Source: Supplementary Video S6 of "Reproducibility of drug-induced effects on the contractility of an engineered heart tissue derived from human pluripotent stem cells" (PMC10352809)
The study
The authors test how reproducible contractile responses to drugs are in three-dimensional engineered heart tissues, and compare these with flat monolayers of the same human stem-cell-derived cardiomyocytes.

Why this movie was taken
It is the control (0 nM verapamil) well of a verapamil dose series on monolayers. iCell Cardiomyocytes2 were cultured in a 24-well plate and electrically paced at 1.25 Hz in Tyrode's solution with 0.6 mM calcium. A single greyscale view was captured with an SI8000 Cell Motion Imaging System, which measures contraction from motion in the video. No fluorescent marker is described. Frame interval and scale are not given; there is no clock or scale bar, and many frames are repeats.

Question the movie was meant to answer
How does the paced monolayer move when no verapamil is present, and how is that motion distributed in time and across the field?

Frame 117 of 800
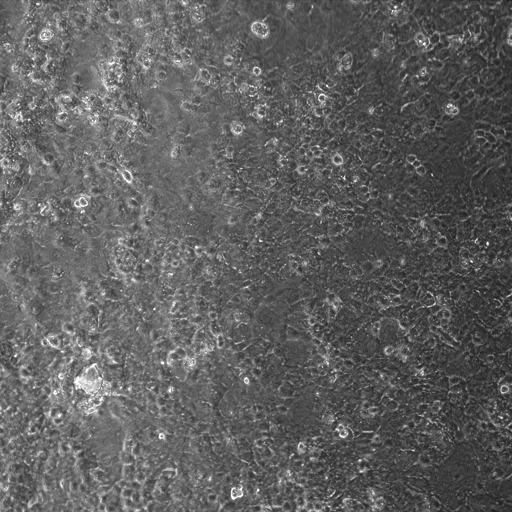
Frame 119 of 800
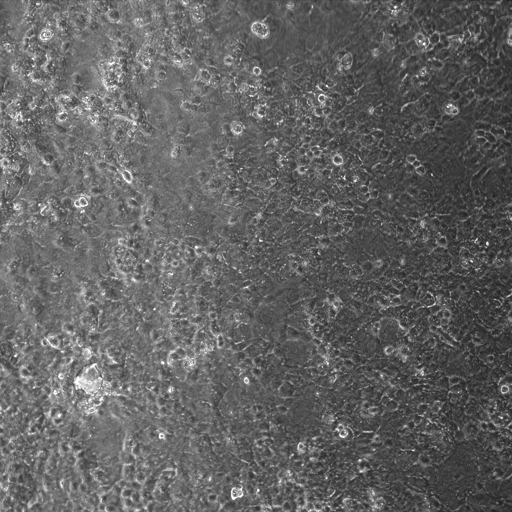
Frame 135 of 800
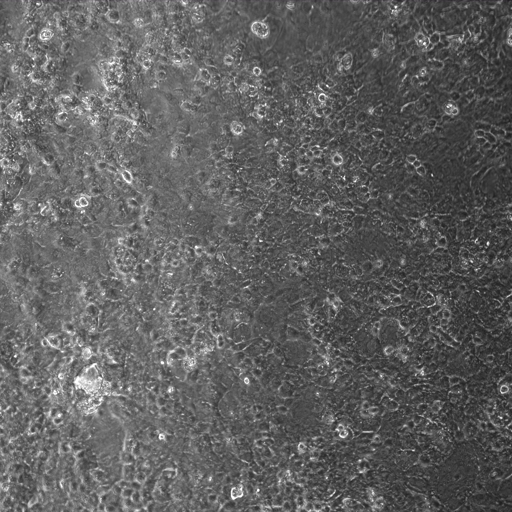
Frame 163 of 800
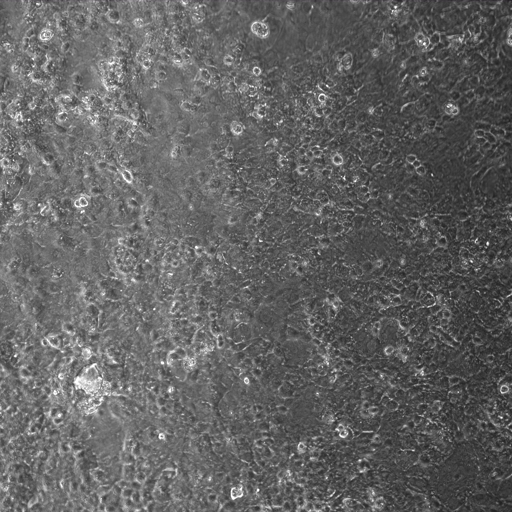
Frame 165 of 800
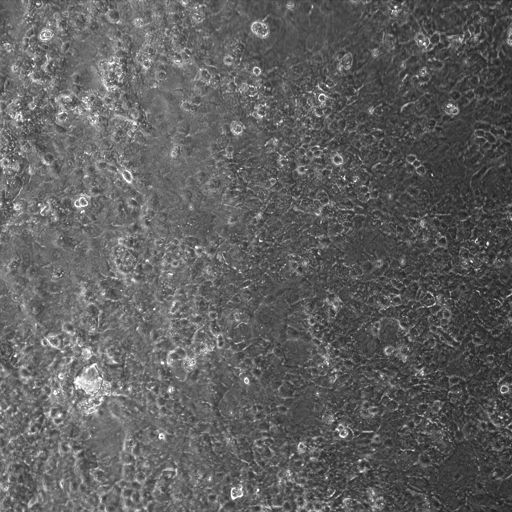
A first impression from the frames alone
Relaxation takes a different path from contraction: cells loop through sideways or opposite positions before settling. Seen (motion measurements in the notes): by frame 135 the movement along the original stroke is nearly undone, yet a typical cell is still displaced by about 70% of its peak, and over a third of the well-moving spots lie beyond rest. At frame 799, about 16 frames after the last peak, a typical cell is still at about 60%. Known: monolayers of such cells on rigid dishes can contract in several phases although their action potentials are alike (PMC9299844). Inference: a single shared twitch that decays in one elastic sheet would retrace its path, so neighbouring groups probably relax on different schedules, and the later ones pull on cells that have already relaxed. The loop shape could then map local relaxation timing without any calcium dye. It also means that a single speed trace, as used in motion-based drug assays, may count late neighbour pulling as the cell's own relaxation. Passive viscoelastic rearrangement of the sheet and its attachments is an alternative.

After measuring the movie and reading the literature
Heart-cell sheet relaxes along a different route
In one paced sheet of human stem-cell heart cells, most spots do not go back the way they came after a beat: 0.16-0.2 s after the peak the displacement pattern has no resemblance to the peak pattern, the same way in all 12 beats measured, though why is untested.

What could not be tested comes first. There is one control field from one well, with no calcium, force, soft-gel or inhibitor data. The only comparable movie, with verapamil, moves too little under coding-like pulses to show a beat. Cause and generality are therefore inference.

What is seen is firm. The sheet beats every 0.8 s. I tracked sub-pixel displacement and averaged 12 beats. At frame 135, 160 ms after peak, the typical spot has 5% of its original stroke left but is still displaced by 69% of its peak. Of 196 well-spaced patches, 77 are significantly beyond rest, 89 are not yet back, and 164 are displaced sideways; 64 are beyond rest in 12 of 12 beats. At the stage of frame 799 displacement is 57% of peak. The first reader's numbers hold.

The late displacement map is unrelated to the peak map (r 0.01-0.03 in each of 12 beats), while odd and even beats agree at 0.99. A synthetic sheet made to retrace its path was tracked as retracing, simulated defocus produced almost nothing, and bright and dark pixels agree. Against this, 40-64% of the image change is not explained by smooth motion, so optical or finer changes contribute.

Why it happens is open. Shortening grows after the peak in 534 of 735 late-shortened patches. The late pattern fades slowly and then fast, unlike passive creep, and activation has no gradient. Uneven active tension with neighbours pulling each other is the best reading. My checks removed two tempting extras: two-peaked shortening times appear equally in a surrogate without groups, and only 385 of 735 late shorteners were stretched first. Different relaxation timing, as the reader proposed, cannot be told from yielding under uniform calcium; passive rearrangement is less likely but not excluded.

An engineered tissue between posts follows a more single path, though not cleanly.

The source paper plots whole-well summaries and its method reduces motion vectors to magnitude; I found no paths or strain maps. The nearest paper, PMC9299844, already showed repeatable multi-peaked motion on rigid supports, with a neighbour-stretching model. PMC7511828 reported direction changes and fast and slow relaxation. Left as new for this field: the return path, the overshoot, the lack of relation between early and late maps, and that only 58% of the speed in the relaxation peak points towards rest, against 32% for random directions.

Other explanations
1. Tracking noise, video coding or whole-field shift: rejected. 12 of 12 beats agree, odd/even r 0.99, shift removal no effect, synthetic control passes. 0.01.
2. Focus, thickness or phase-contrast change posing as motion: simulated defocus gives about zero and bright/dark pixels agree; but 40-64% of image change is unexplained by translation. 0.07 as main cause; likely a minor contributor.
3. Passive viscoelastic rearrangement of sheet and attachments: the decisive tests (calcium, myosin inhibitor, soft gel) cannot be run here. Against it: decay speeds up at its end, shortening still grows in 534/735 late shorteners. Non-uniform or nonlinear viscoelasticity is not excluded. 0.12.
4. Conduction delay or wave: no onset gradient. 0.02.
5. Uniform calcium with strong groups yielding (model in PMC9299844): a form of the best explanation, not excluded, 0.4.
6. Non-muscle or poorly attached patches dragged along: may shape the pattern; not tested.

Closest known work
PMC9299844 (opened) is nearest: monolayers including iCell2 on glass/plastic; multi-peaked local motion, constant beat to beat, beside simple twitches; uniform voltage; lost on soft gel or after detachment; model in which strong cells stretch neighbours and then yield. Same: phenomenon, cell product, rigid support, mechanism. Left as new: two-dimensional return paths, overshoot past rest, and the measured lack of relation between peak and late fields; its readout is an amount of motion per grid square. I read passages, not every figure or its videos.
PMC7511828 (opened): motion vectors of hiPSC-CM sheets; contraction and relaxation directions depend on pacing site; fast and slow relaxation; passive stretch suggested. Differs: sheet-scale, ascribed to SERCA and NCX, no return-path analysis in the passages read.
PMC13574337 (passages opened): sarcomere tug-of-war and overextension in single cells on gels, largely stochastic; here the pattern repeats in all 12 beats.
PMC3984432 (abstract only): displacement tracking in single cells.

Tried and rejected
Two cell groups from two-peaked timing of shortening: repeated in odd and even beats and in the spaced subset, but reproduced by a group-free surrogate, so withdrawn. 'Late shorteners are first stretched': only 385 of 735, withdrawn as a rule. Whole-field drift, coding phase, defocus, tracker bias, conduction gradient, link of late strain to texture (r 0.01): none explains the effect. Verapamil well after removal of 20-frame periodicity still shows coding-like pulses, so drug sensitivity cannot be judged. Engineered tissue: only a loose contrast.

